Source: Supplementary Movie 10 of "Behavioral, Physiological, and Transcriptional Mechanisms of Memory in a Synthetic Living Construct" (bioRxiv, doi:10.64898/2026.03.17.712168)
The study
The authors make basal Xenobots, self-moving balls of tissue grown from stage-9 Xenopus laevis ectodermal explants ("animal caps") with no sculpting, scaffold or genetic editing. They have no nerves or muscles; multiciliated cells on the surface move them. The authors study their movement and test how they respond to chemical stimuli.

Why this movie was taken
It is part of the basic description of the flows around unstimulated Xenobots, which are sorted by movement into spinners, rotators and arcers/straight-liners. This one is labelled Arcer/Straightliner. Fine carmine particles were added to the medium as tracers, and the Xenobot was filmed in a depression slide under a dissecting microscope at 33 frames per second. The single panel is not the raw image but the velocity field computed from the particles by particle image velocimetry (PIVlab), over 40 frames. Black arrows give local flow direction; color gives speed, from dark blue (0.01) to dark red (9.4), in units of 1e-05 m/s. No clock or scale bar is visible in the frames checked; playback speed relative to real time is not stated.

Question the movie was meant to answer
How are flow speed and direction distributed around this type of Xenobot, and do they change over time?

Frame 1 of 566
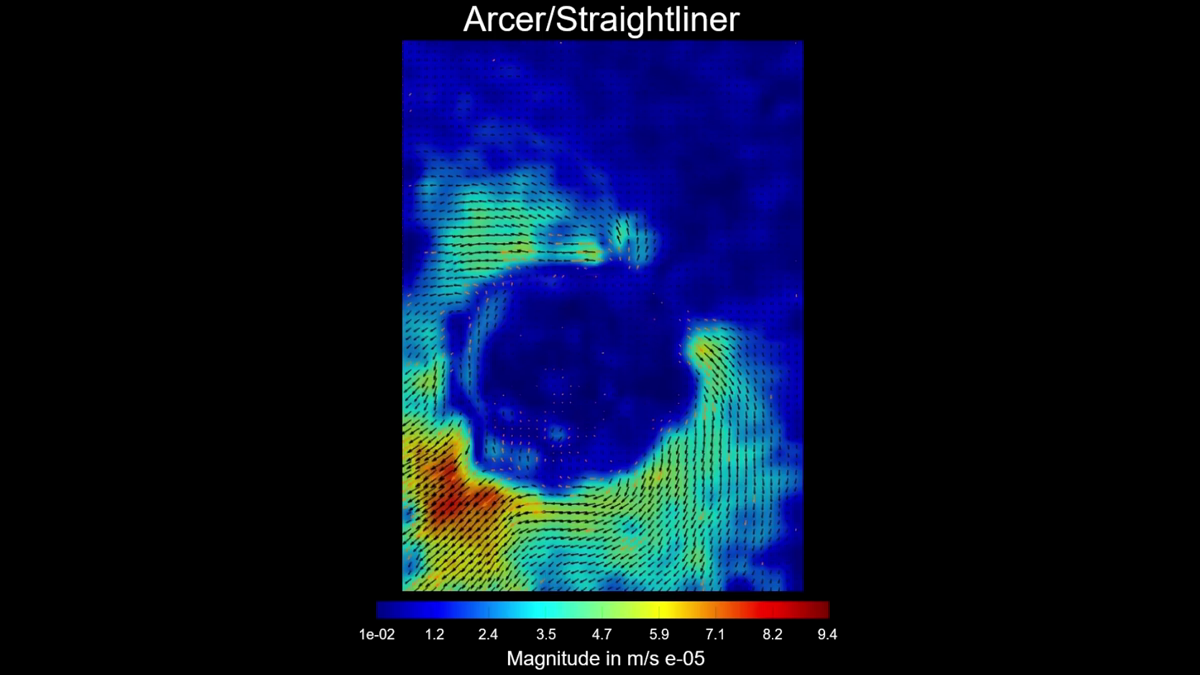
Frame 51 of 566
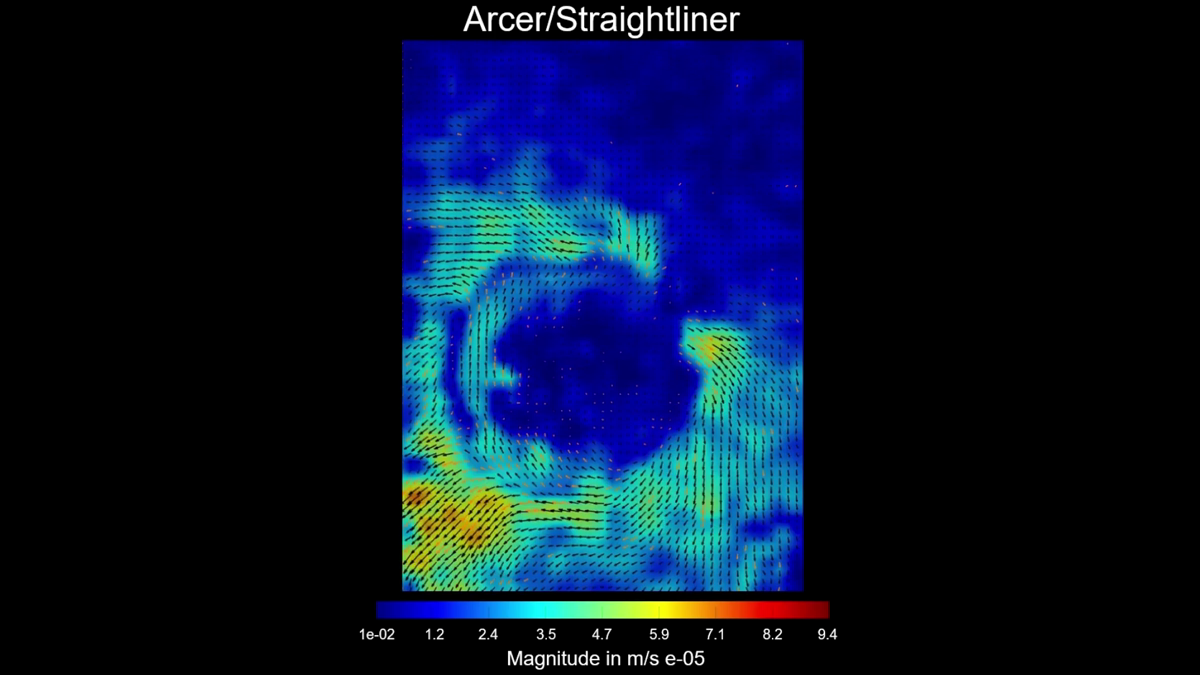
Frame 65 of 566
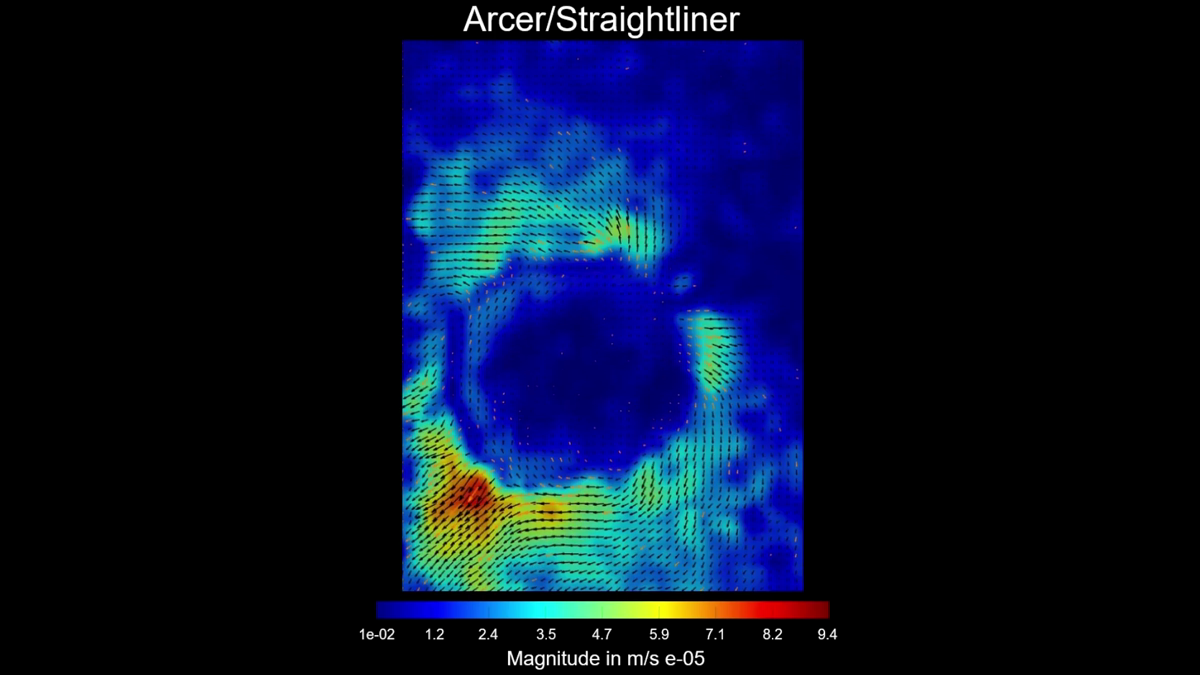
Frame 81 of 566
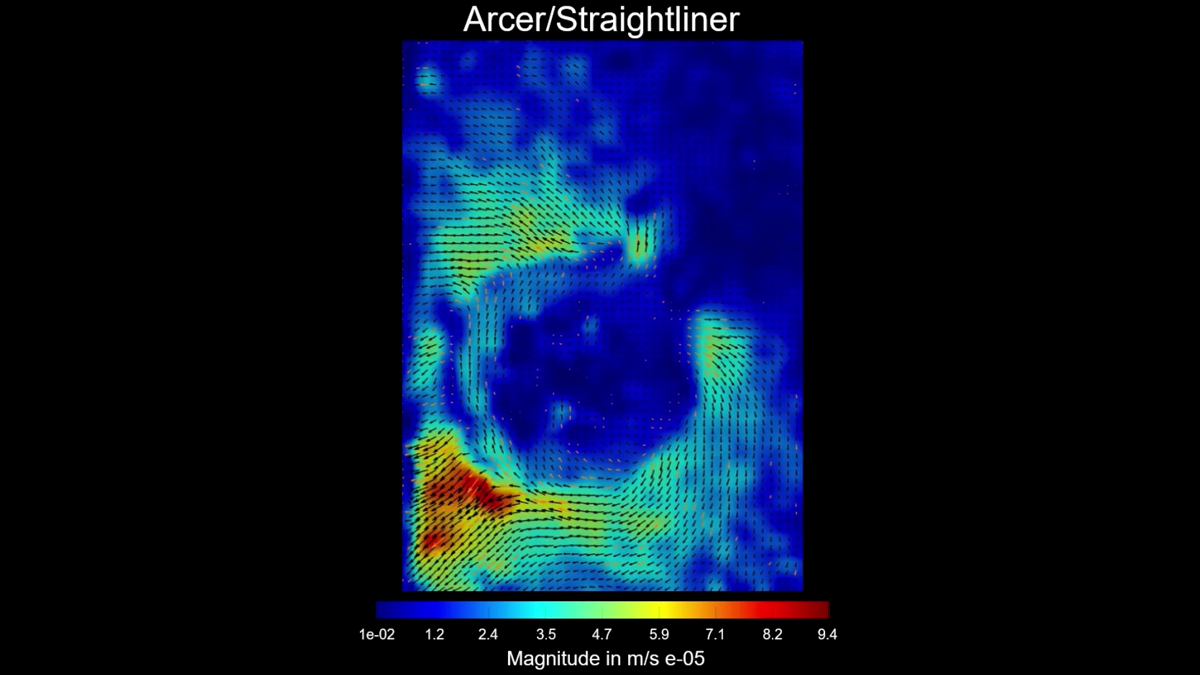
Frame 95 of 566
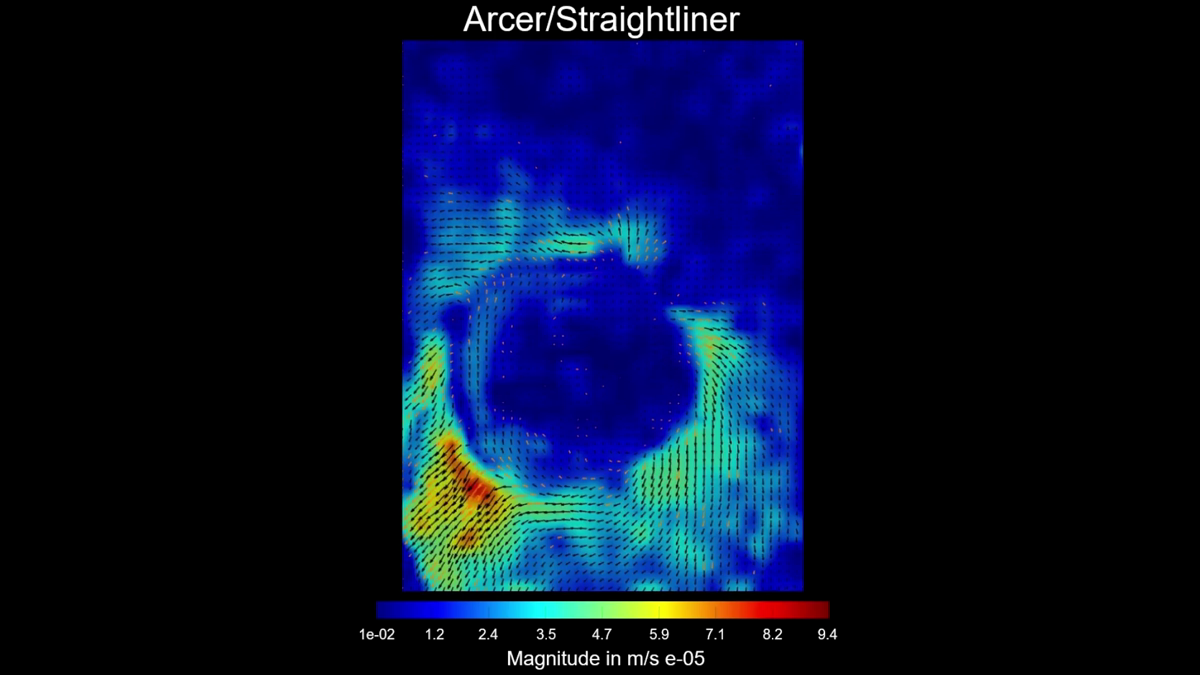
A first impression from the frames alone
Local speeds change too much from field to field to be explained easily by tracer sampling. Seen: streams change strongly from one field to the next. The gap-bearing flank is broad at 81, weak at 95 and broad at 111. It repeats low-high-low at 209/225/241 and 370/386/395. Inference: if fields are consecutive at 33 fps, water at 3-9 e-05 m/s moves only about 1-3 µm per field. Nearly the same particles should then sit in each PIV window, so sampling error should carry over. This weakens the explanation my notes used most. Remaining options: sub-pixel tracking error; frame pairs that share a camera frame, which can make successive errors opposite in sign; fields that are not consecutive; or real beat-scale unsteadiness undersampled at 33 fps, because Xenopus epidermal cilia beat at about 20-30 Hz. The last option would make the movie an aliased view of ciliary pumping.

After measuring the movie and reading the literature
Tracer turnover does not explain flow-map flicker
Computed water speeds around one Xenobot flicker from frame to frame; turnover of tracer particles is too slow to cause it, tracking error explains part, and a remainder shared by neighbouring tracers could be a recording artefact or real water motion.

Multiciliated cells drive water round this Xenobot into one outflow and two flank streams. The reader saw the streams brighten and fade between maps and doubted that tracer sampling could explain it. The decisive tests of cause (a non-motile Xenobot, uncompressed or high-speed filming) could not be run, so what follows separates contributions in one clip only.

The flicker is there. The movie holds 39 maps, and speed at a typical point in moving water varies by 14-25% of its mean. Movie 9 shows the same clip in brightfield. PIV on it recovers the same mean flow, and fluctuations match one map to one frame step in 36 of 36 overlapping maps. Maps are consecutive, so nearly the same tracers fill each window and a sampling error should persist. Instead fluctuations partly reverse: lag-1 is -0.22 to -0.26, outside the permutation range. Noise-free steady planar flow gives 1% scatter. The reader was right on this point, though tracer depth was not modelled.

It does not follow that the water is unsteady. Simulated steady flow with camera noise, measured the same way, gives 9-20% scatter and lag-1 near -0.4, against 24% and -0.25 in Movie 9. Neighbouring maps share a camera frame, so a position error raises one speed and lowers the next. Noise level is uncertain, so this covers about 13-63% of the variance; I cannot claim that it is most.

Several measurements oppose noise alone. Scatter grows with frame separation, and a simulation with locally unsteady flow resembles this better than the steady one. Tracked particles show almost none of the reversal predicted, and separate particles share motion that the control lacks, about 5% of single-particle variance at 20-30 px. The shared part is neither simple shake, since the slow corner is quiet, nor pure frame-time jitter, since y does not fit. A peak near one third of a cycle per map fits aliased 22 Hz beating if the camera ran at 33 fps, but also a codec pattern like that in Movie 9. These remain untested.

Scatter recurs in 2 of 2 other PIV movies, clear reversal in 1 of 2 and only in part of its water. Figure 2D shows one map; the passages read give no error or time analysis. Figure 3 was not viewed, and no literature paper was opened.

Practical reading: single maps should not be read as biology; the average pattern is reproducible between two analyses of one clip.

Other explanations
- Tracer turnover: against it, 0.009 px in noise-free steady control and negative lag-1. Tracers at different depths were not modelled and may add to the growth with separation. About 5% as main cause.
- Fields not consecutive: rejected for Movie 10, about 2%.
- Rigid camera/stage shake: partial at most. A uniform vector explains 22% of Movie 10 variance (random-direction null median 7%, maximum 16%) and its time course matches Movie 9 water (r 0.82, 0.72); body and water shifts correlate 0.25 in x and 0.54 in y. Against: the slow corner moves only 0.03 px versus about 0.1 in outflow, and right stream versus outflow in y is 0.07.
- Frame-time jitter: fluctuation weights scale with mean vx (r -0.99, 6 regions) but not with vy (0.07). Partial at most.
- Compression of the camera file: not tested; Movie 9 frame differences carry a line at 0.339 cycles/frame, near Movie 10's 1/3 peak. About 40% for the shared part.
- Aliased ciliary beating or other real unsteadiness: not excluded, about 20% as a material share of the shared part. Movie 10 peak 0.333 cycles/field (p=0.005 fast, 0.025 mid, 0.105 slow) could alias 22 Hz, if 33 fps holds.

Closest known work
No literature paper was opened in full; all comparisons rest on search-result openings, so novelty is not established.
- PMC5510807 (not opened): micro-beads tracked in cilia-driven flow over nasal cells. Same: tracers report ciliary flow. Differs: airway cells, high-speed video, no Xenobot.
- PMC5510810 (not opened): companion model with periodic velocity at the ciliated edge. Differs: model.
- PMC3274070 (not opened): PIV velocity range improved with several pulse separations; related in principle to my longer-separation test.
- PMC12467051, PMC10811512 (not opened): ciliated biobot motility.
Left as new: only a measurement caution for this movie; the differencing effect is elementary and was reproduced by simulation.

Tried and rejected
- Colour decoding failed at first, corrected in a check.
- Body drift in Movie 10: cross-correlation gave 0.2 cells where Movie 9 predicts about 2; edge positions were inconsistent. This disagreement is unresolved; spacing rests on fluctuation matching.
- Offset search starting at 0 missed the match, which lies at lag -3. Steps of 2 or 3 frames matched poorly.
- Removing the global vector hardly reduced Movie 9 PIV variance (0.082 to 0.073); rigid plus scale leaves SD 0.534 of 0.612 in Movie 10.
- Per-window lag-1 over 120 undetrended frames was positive in fast water (0.17); that stretch includes irregular frames. The detrended first 37 pairs give -0.25.
- Frame-mean sums over 36 steps: x shrinks like position jitter (1, 0.78, 0.36, 0.25), y does not (1, 0.84, 0.90, 1.00).
- First body registration crashed, redone in a check.
- Beat-line search: Movie 6 peak 0.256 (p=0.025 in mid-speed only), Movie 8 none significant.
- Calibration: 3.5e-05 m/s per Movie-9 px/frame at 33 fps implies about 1.06 um/px and a body of about 245 um; unverified and unused.

